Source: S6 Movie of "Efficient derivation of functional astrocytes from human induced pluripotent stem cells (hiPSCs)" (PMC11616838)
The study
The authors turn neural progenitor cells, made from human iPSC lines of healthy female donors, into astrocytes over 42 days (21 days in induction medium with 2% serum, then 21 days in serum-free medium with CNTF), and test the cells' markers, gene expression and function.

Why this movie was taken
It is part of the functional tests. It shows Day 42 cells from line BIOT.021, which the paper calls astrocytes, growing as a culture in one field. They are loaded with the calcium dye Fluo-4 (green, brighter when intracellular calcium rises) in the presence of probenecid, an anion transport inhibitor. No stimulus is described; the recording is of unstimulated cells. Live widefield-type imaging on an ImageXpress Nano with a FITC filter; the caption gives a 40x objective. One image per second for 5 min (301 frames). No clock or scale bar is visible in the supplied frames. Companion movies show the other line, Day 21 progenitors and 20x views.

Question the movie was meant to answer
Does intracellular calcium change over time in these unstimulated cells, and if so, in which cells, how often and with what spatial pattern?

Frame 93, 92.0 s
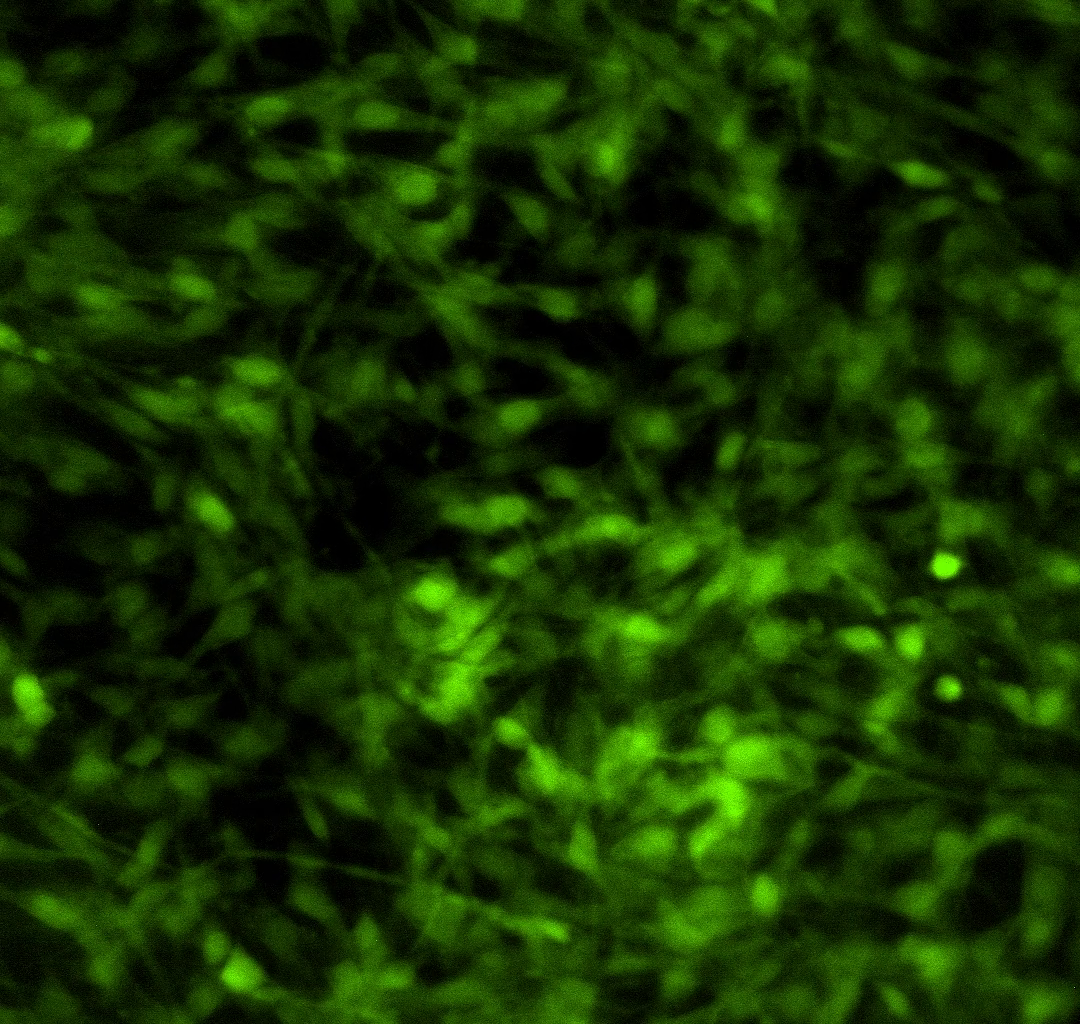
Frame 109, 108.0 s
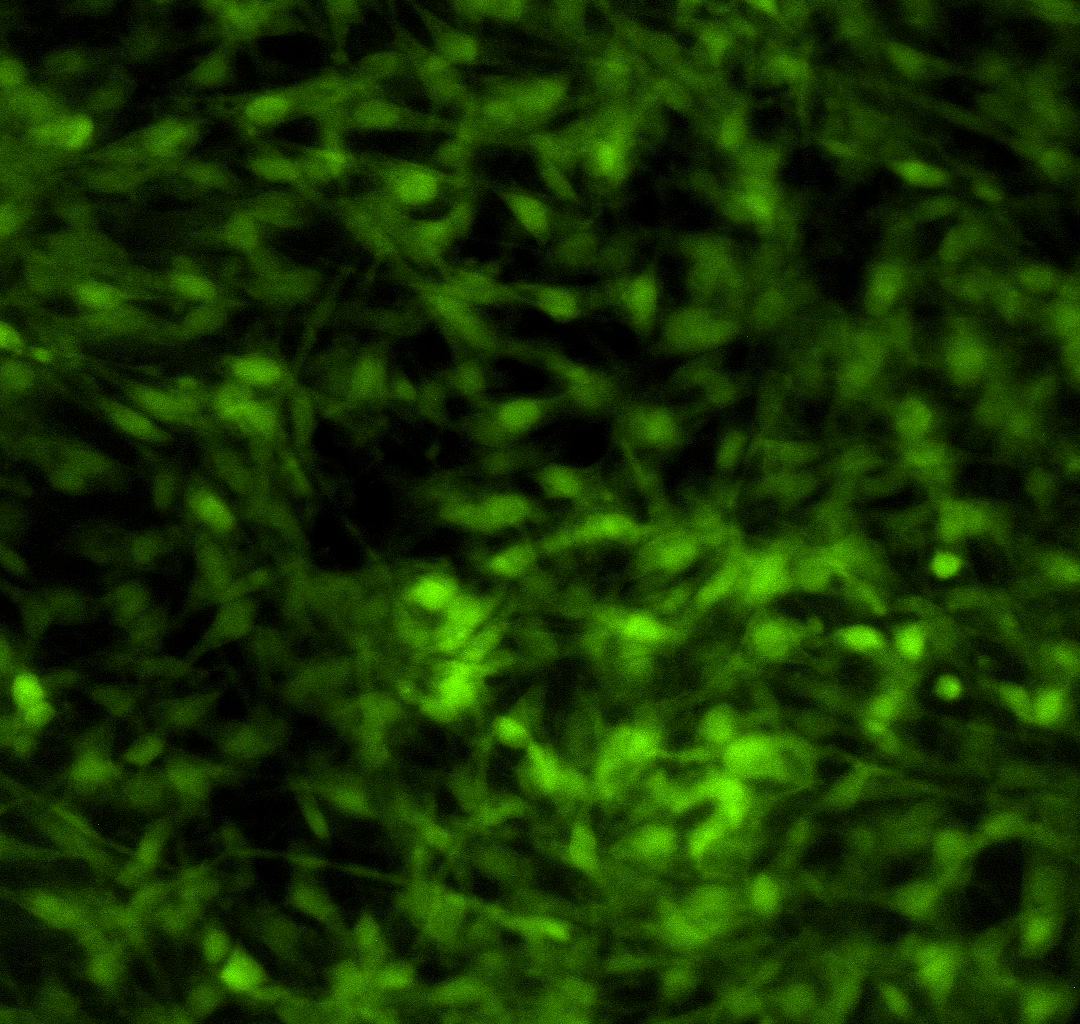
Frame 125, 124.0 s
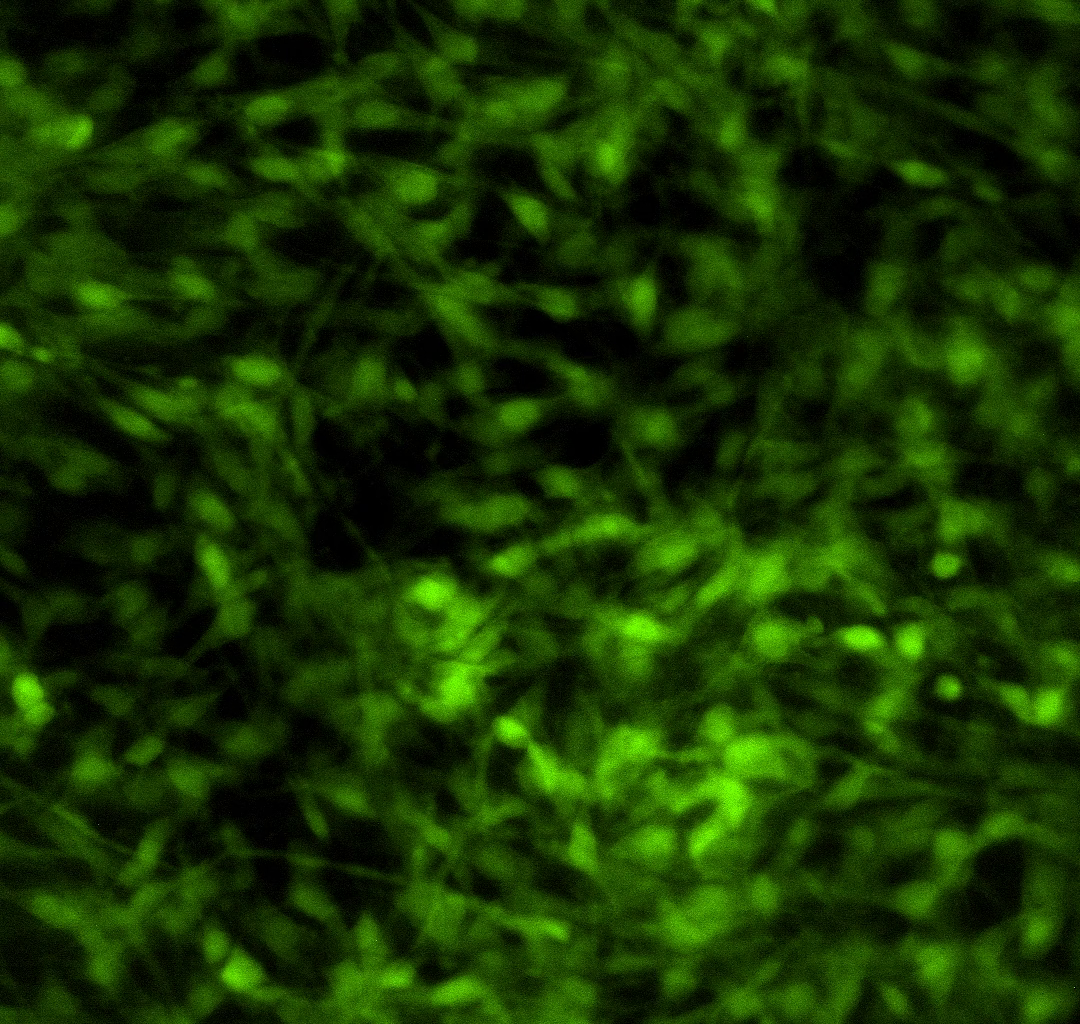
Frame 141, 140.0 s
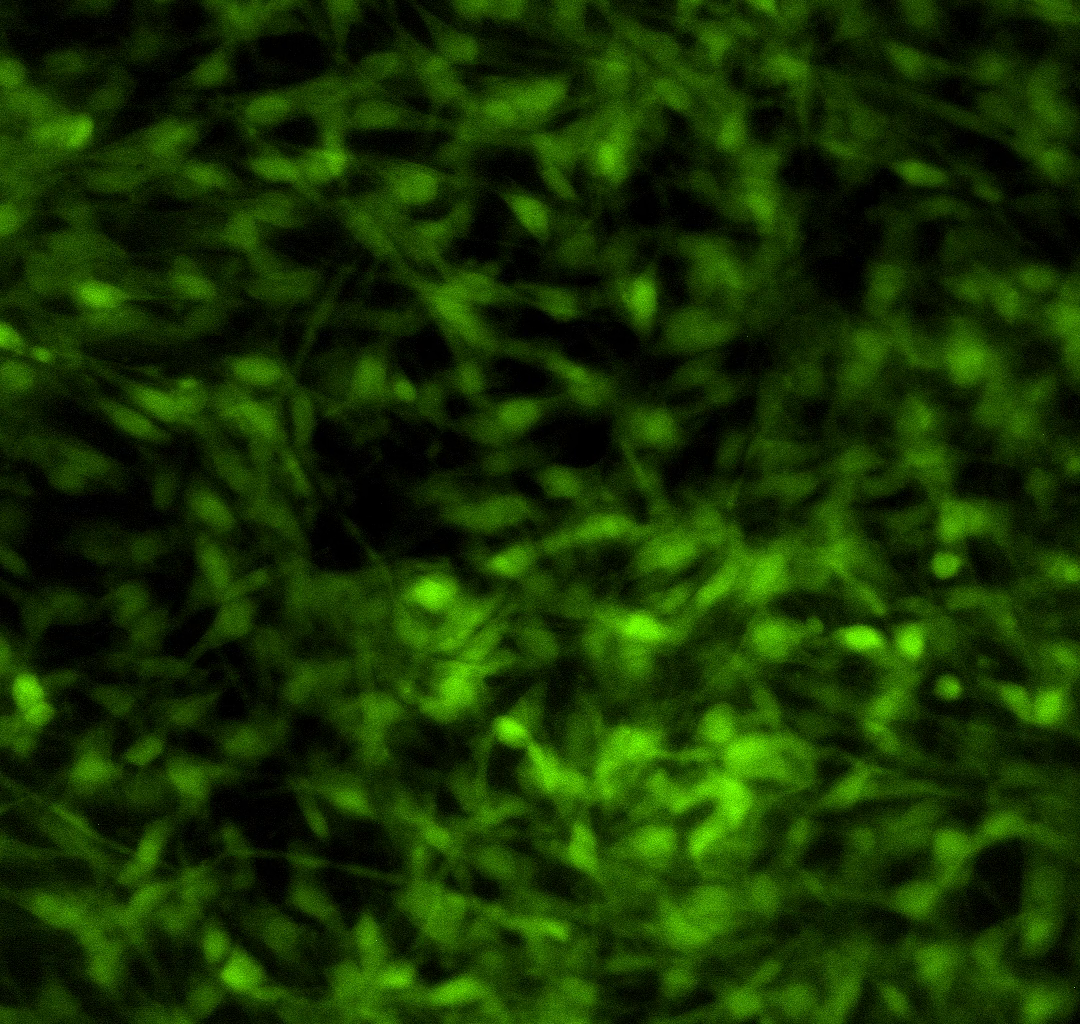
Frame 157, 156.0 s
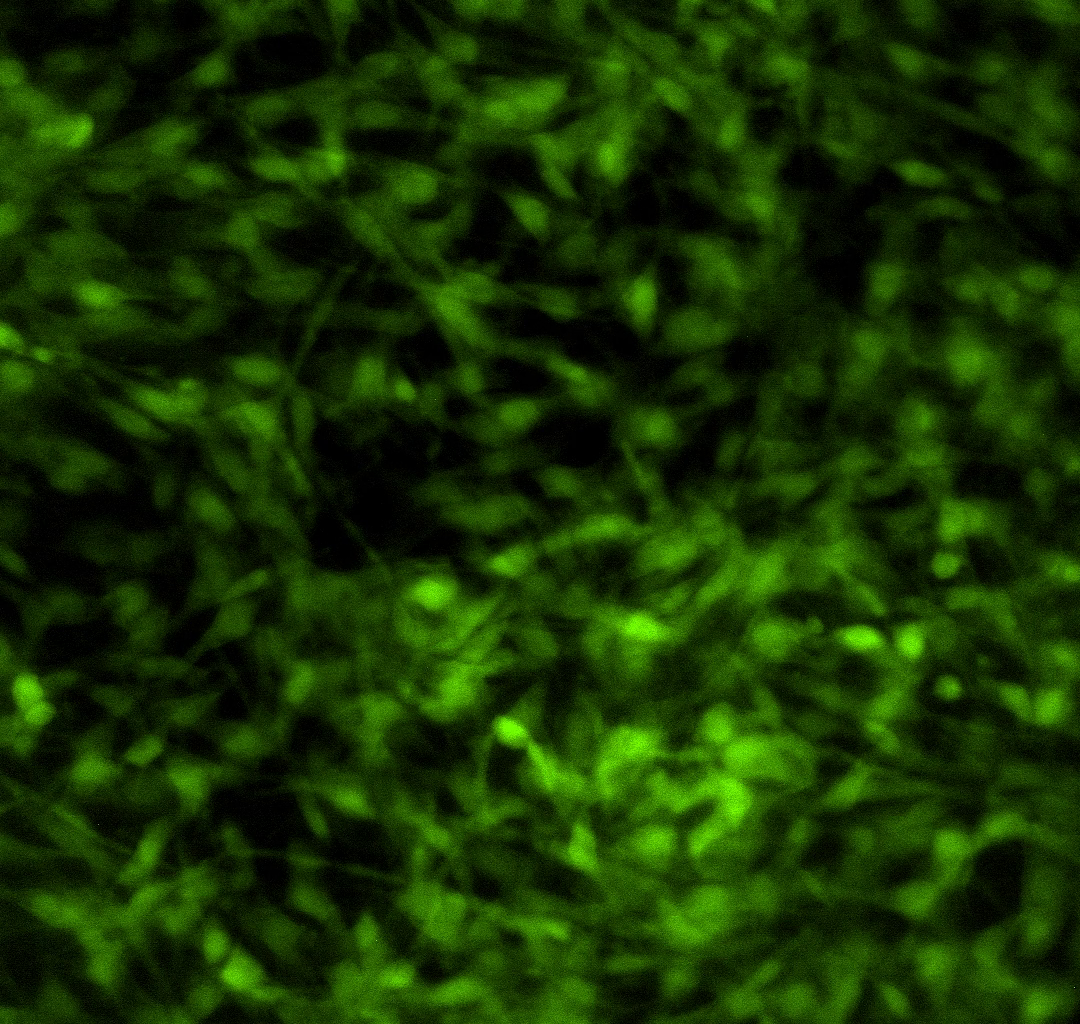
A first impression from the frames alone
A round cell loses its dye as nearby somata become and stay brighter. Frames: the upper round cell is very bright to about 94 s, clearly dimmer at 102-108 s and stays dim; over roughly the same period oval somata to its lower left and cells near the right edge brighten and remain bright at 120-172 s. Inference: a membrane failure would release ATP and potassium that could raise calcium in neighbours. The culture was already rising, so coincidence is quite possible; a causal link has not been tested.

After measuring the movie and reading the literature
One bright cell fades; neighbours show no response
A very bright round cell fades over about a minute, but the 24 cells measured closest to it do not, as a group, brighten more than cells elsewhere in the dish, so no signal to them could be detected.

The first reader saw a very bright round cell lose its signal while cells around it brightened, and suggested that a failing membrane might excite neighbours. What the movie cannot test is cause: there is no viability dye and no ATP blocker.

The fading is real, in one cell. It sits at the ceiling of the display until about frame 96, then fades with a time constant of about 27 s to a stable level, keeping about 38% of its net signal. Its outline holds and no dye puff appears around it. The apparent step is partly clipping: the unclipped rim sags from about frame 80-88. Slow dye leakage and calcium falling from a plateau are both possible; one dye cannot decide.

The neighbour effect is not supported. Of four named cells nearby, two gain, one does not change and one falls. The two that gain had 38-46% of their rise before frame 90. The whole culture was brightening, peaking near frame 120. With that shared trend removed, the 24 of 315 cells within 160 px gained no more than cells around other centres, for every onset tested from 76 to 100. Thirty-one of 315 cells rose by more than 0.2; two lie near the round cell, and 74% of equal discs hold at least two. The test could see a transient of 0.15-0.2 in all near cells or 0.3 in half of them, but would miss weaker, sparser or steeply distance-graded effects.

Two results go against this reading. Sharp upward breaks at frames 86-94 occur in only four cells, and two are the near ones; 3.8% of discs match, in a window chosen after seeing them. In raw grey levels the near group ranks 0.076 at onset 76, though not at 92-100. Also, published laser lysis of astrocytes found no fall of amplitude with distance within 70 um, so the missing gradient alone is weak evidence.

In one of five other movies, S4, a saturated round cell fades similarly; its 19 near cells show no extra gain during its fall. Of 46 automatically picked dimming spots, one ranked at or below 0.05, as chance would give.

The passages of the paper that I read, and Fig 5, its only calcium figure, show repeated spikes in single regions and nothing about this cell. The mechanism is already known from PMC9364045. Nothing new is established; the likeliest reading is coincidence. It is useful only as a caution to leave such clipped round cells out of activity counts.

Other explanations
1. ATP or potassium from a failing membrane raises calcium in neighbours (about 7%). For: known after laser lysis (PMC9364045); 2 near cells steepen at 88 and 92. Against: 24 near cells show no group gain; both had 38-46% of their gain already; slow partial fade. A response in one or two cells is not excluded.
2. Shared upstream cause (about 5%). For: changes cluster at 75-96. Against: no local excess in dF/F0, and another nearby cell falls.
3. For the fade: complete membrane rupture (under 15%). Against: tau 27 s, 38% of net signal kept, outline unchanged, no puff. A small pore or bound dye could still give this.
4. For the fade: recovery from a calcium plateau, not excluded. The lower round cell (952,687) rises 137 -> 215 net in about 30 s, then decays with tau about 120 s.
5. Focus, drift or display artefact: drift at most 0.6 px and smooth field mean; 8 other bright spots in this movie also dim, at their own times. Clipping does distort the apparent start.
6. Lower round cell as trigger: rise at frames 8-20, no distance dependence (rho -0.05, p 0.42).

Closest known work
PMC9364045 (opened, passages), nearest: laser lysis of one astrocyte causes ATP-dependent calcium transients (width about 13 s) in nearby cells and weakens spontaneous activity; amplitude did not depend on distance within 70 um, time to peak did. Same: astrocytes, one cell lost, neighbours watched. Differs: abrupt deliberate lysis with clear responses. What is left as new here: nothing established.
PMC5640625 (opened, passages): mechanically evoked astrocyte waves, largest area at 24 s, persistent near the source and transient further off. Same: local spread on a time scale covered by the test. Differs: mechanical stimulus.
Opening of abstract only: PMC8307140, lytic ATP release; PMC7771078, laser injury in heart cells.

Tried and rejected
Distance correlation, distance bins and random-centre ranking. Trigger times every 10 frames from 25 to 245 (near-minus-far gain -0.025 to +0.048, -0.017 at 95). Onset scan 76-100 in dF/F0 and grey levels, motivated by the early rim sag (grey levels 0.076 at 76). Broken-line fits and field-wide break census (2 of 4 breaks are near, against my reading). Timing of transient rises: 3 and 4 among 32 near cells in bins 80-100 and 100-120, against 26 and 33 field-wide. Lower round cell as trigger. Dye puff search. Other faders as triggers (automatic picks, many may be ordinary transients or bleaching). S4 onset: a check put it at 226, but its core leaves saturation at about 170 and its rim sags from early on; re-tested at 110-180. Injected controls: distance-decaying gains below 0.3 would be missed.

